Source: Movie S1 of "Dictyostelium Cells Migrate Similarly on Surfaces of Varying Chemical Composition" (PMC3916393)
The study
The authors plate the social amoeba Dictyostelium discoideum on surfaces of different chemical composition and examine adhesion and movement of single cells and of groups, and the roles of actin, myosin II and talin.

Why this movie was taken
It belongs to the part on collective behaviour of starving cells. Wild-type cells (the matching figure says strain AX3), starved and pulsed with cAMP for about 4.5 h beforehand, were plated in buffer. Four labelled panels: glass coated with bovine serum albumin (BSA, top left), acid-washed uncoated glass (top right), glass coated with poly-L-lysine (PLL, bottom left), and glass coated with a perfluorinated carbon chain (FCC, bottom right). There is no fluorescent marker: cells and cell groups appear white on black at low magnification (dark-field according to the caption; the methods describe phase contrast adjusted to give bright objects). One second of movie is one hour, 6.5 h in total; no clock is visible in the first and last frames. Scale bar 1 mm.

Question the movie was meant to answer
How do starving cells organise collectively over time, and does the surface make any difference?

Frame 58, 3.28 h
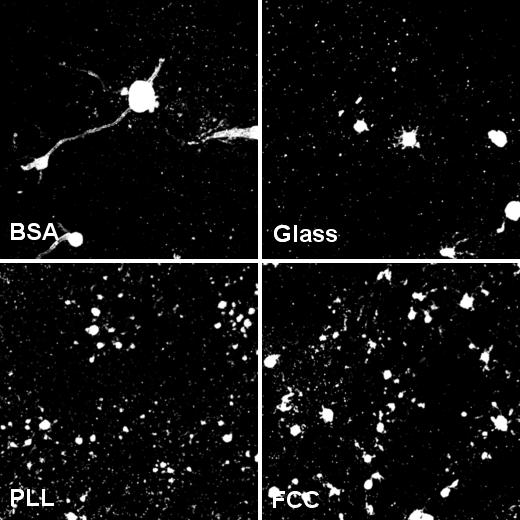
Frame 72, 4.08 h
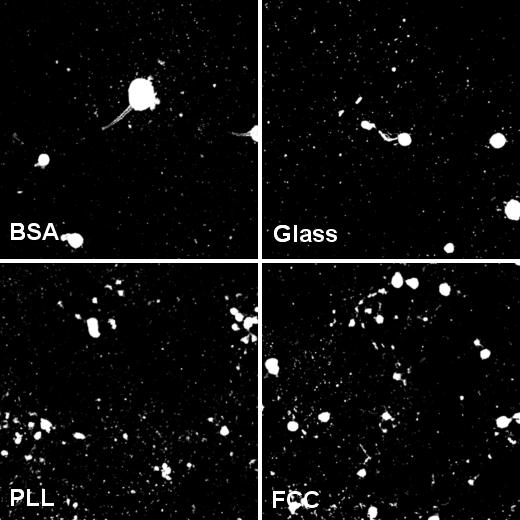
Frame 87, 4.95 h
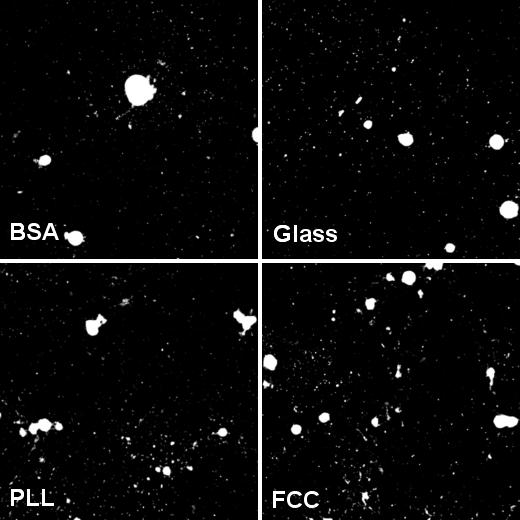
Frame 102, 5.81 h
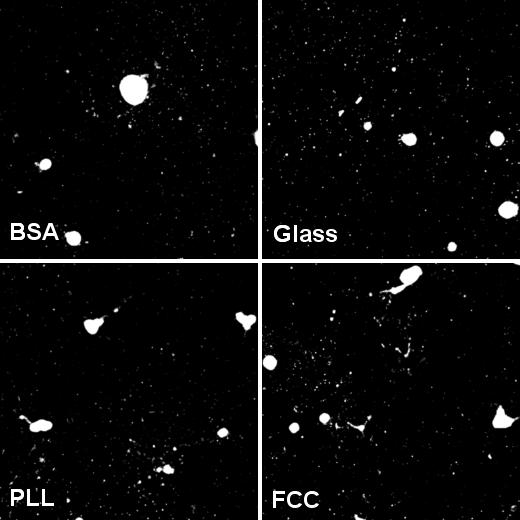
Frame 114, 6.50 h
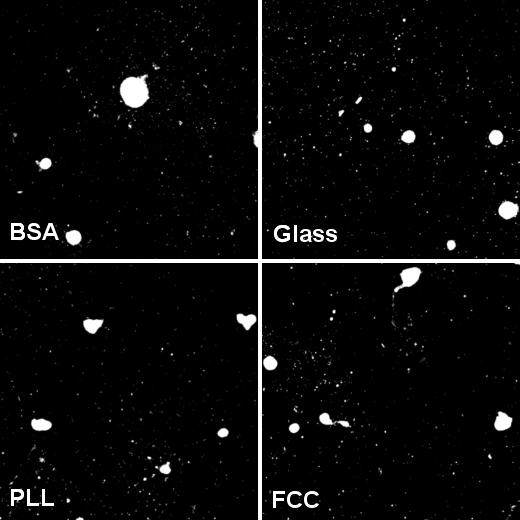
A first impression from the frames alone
Four surfaces with different routes end with nearly the same number of aggregates per field. Seen: at 6.50 h, counting compact groups and including clear edge ones, I get about 4 on BSA and about 5 each on glass, PLL and FCC, in equal fields of about 1.85 mm. The routes were very different (streams, late streams, clump fusion), and early cell coverage differed (about 20% on FCC and BSA, about 8% on PLL). Aggregate sizes differ strongly, but number and spacing do not. Inference: a length set by cAMP range and decay may fix territory spacing, while adhesion sets speed, route and the evenness of sizes. With one field each and small counts, chance is a real rival, and FCC and PLL were still changing.

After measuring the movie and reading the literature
Four surfaces, similar few clumps at the end
Starving amoebae on four different surfaces each ended as three to six clumps in one field of view, but clump sizes and spacing differed, so this shows only roughly similar numbers, much as the paper already states.

Starving Dictyostelium cells gather into mounds. The first reader noticed that on four surfaces, after very different routes, each field held nearly the same number of mounds, and proposed that a cAMP length sets their spacing. The tests this needs, replicate fields and altered cAMP breakdown, cannot be run: there is one field per surface and no other movie.

The end count is about right: on BSA, glass, PLL and FCC I find 4, 5, 5 and 6 at frame 114 and 3, 5, 5 and 5 at frame 130, the fourth BSA mound being a sliver at the frame edge. The agreement comes late. At frame 72 the counts are 4, 6, 16 and 18. Within frames 72-114 they lie within one of each other in 0 of 22 sampled frames at cuts of 25 to 60 px. Against this, counting only groups above 100 px they do so in 16 of 22. The match therefore depends on what is called an aggregate. Frame 114 may be nearer 5.7 h than 6.5 h (inference).

Spacing is not shown to be shared. Mean nearest-neighbour distance runs from 418 um on glass to 724 um on BSA, and all four panels are compatible with random placement. Sizes differ strongly: one mound holds 71% of aggregate area on BSA, against 28% for the largest on PLL.

Near-equality means little at these numbers. Counts of 4 and 5 allow a density ratio from 0.27 to 6.3. Four equal-density Poisson fields would be this even 4.3% of the time, or 14% with the final BSA count of 3, so there is a hint of extra evenness, picked after the fact. It is not repeated in the paper's Fig. 4A, where my by-eye counts of 6, 5-6, 9-10 and 8 are no more even than chance (P about 0.34) and two- to threefold denser than in the movie. That speaks against one fixed length, if the scale bars are right. Adhesion to PLL is also reported to suppress cAMP relay (PMC4938087).

I favour ordinary late merging plus small numbers (about 0.65). Secreted size-regulating factors remain possible; no cause was tested here.

The paper already says cells typically reach 5-8 territories after about 6 h and that surfaces do not alter the ability to form aggregates, and the Fig. S4 legend says final object sizes are similar (the picture could not be opened). Only per-surface number and spacing are left over, and this movie cannot supply them. I score it low.

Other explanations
1. A length fixed by cAMP range sets spacing while adhesion sets route (first reader). Untested: needs changed cAMP breakdown. For: similar end counts; cAMP is known to affect territory size (PMC3341216). Against: nearest-neighbour means 418-724 um, 4 of 4 fields compatible with random placement; PLL and FCC reach their number by merging; Fig. 4A is about 2.2-2.7 times denser in aggregates than the movie (28-31 in about 8.9 mm2 against 18-20 in about 13.8 mm2, exact binomial p 0.001-0.008; a check, using my by-eye figure counts and both printed scale bars); PLL adhesion suppresses cAMP relay (PMC4938087). The density difference assumes both scale bars are right and that plating conditions were the same, which is not stated. About 0.1.
2. Secreted factors regulate aggregate size (authors' view). For: known biology; slight evenness of counts. Against: it should even out sizes, yet the largest share is 0.71 on BSA and 0.28 on PLL. Area is not cell number. Untested here. About 0.2.
3. Unmatched cell density or field choice hides real differences. For: early coverage 5-15%; the BSA field is centred on one large mound; 1 field per surface. Against: coverage and final number are not positively related in these 4 panels. Compatible with the best explanation.
4. Segmentation artefact. The frames are binarised (Methods) and counts depend on cut-off, but the mounds are plainly visible; rejected as the whole answer.

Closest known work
Nearest: PMC3916393 (opened; the source). Same: a few aggregates on all surfaces by different routes. Left over: only per-surface counts and spacing, from 1 field each. PMC4938087 (opened, passages): PLL adhesion suppresses cAMP oscillations and relay, and it cites earlier work that cells on PLL can form only small aggregates; it differs in not counting aggregates on these four surfaces in the passages read. PMC3341216 (opened, passages): aggregates per cm2 30.6 control, 12.4 with adenosine, 76.2 with caffeine at equal density, so number is chemically adjustable; no surface comparison seen. PMC6592521 (opened, passages): tert mutants aggregate largely by clumping and make more, smaller mounds; a mutant, not a surface. PMC4191097 and PMC2568059: tried, not in the open collection. PMC6408547 and PMC5396852: search openings only.

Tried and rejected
Agreement over the stated range: 0 of 22 sampled frames at cuts of 25-60 px, but 16 of 22 at 100 px. Regular spacing: 0 of 4 panels outside the random range, weak at n of 3-6. Fixed length across experiments: Fig. 4A about 2.2-2.7 times denser. Evenness in Fig. 4A: no tighter than chance, P about 0.34. Final number rising with early coverage: no positive relation, n 4. Counts still falling: not within the movie, though FCC's plateau is short. Repeated frames: none. Equal final sizes, as the S4 legend says: not so by area on BSA, though the paper measures skeletons.

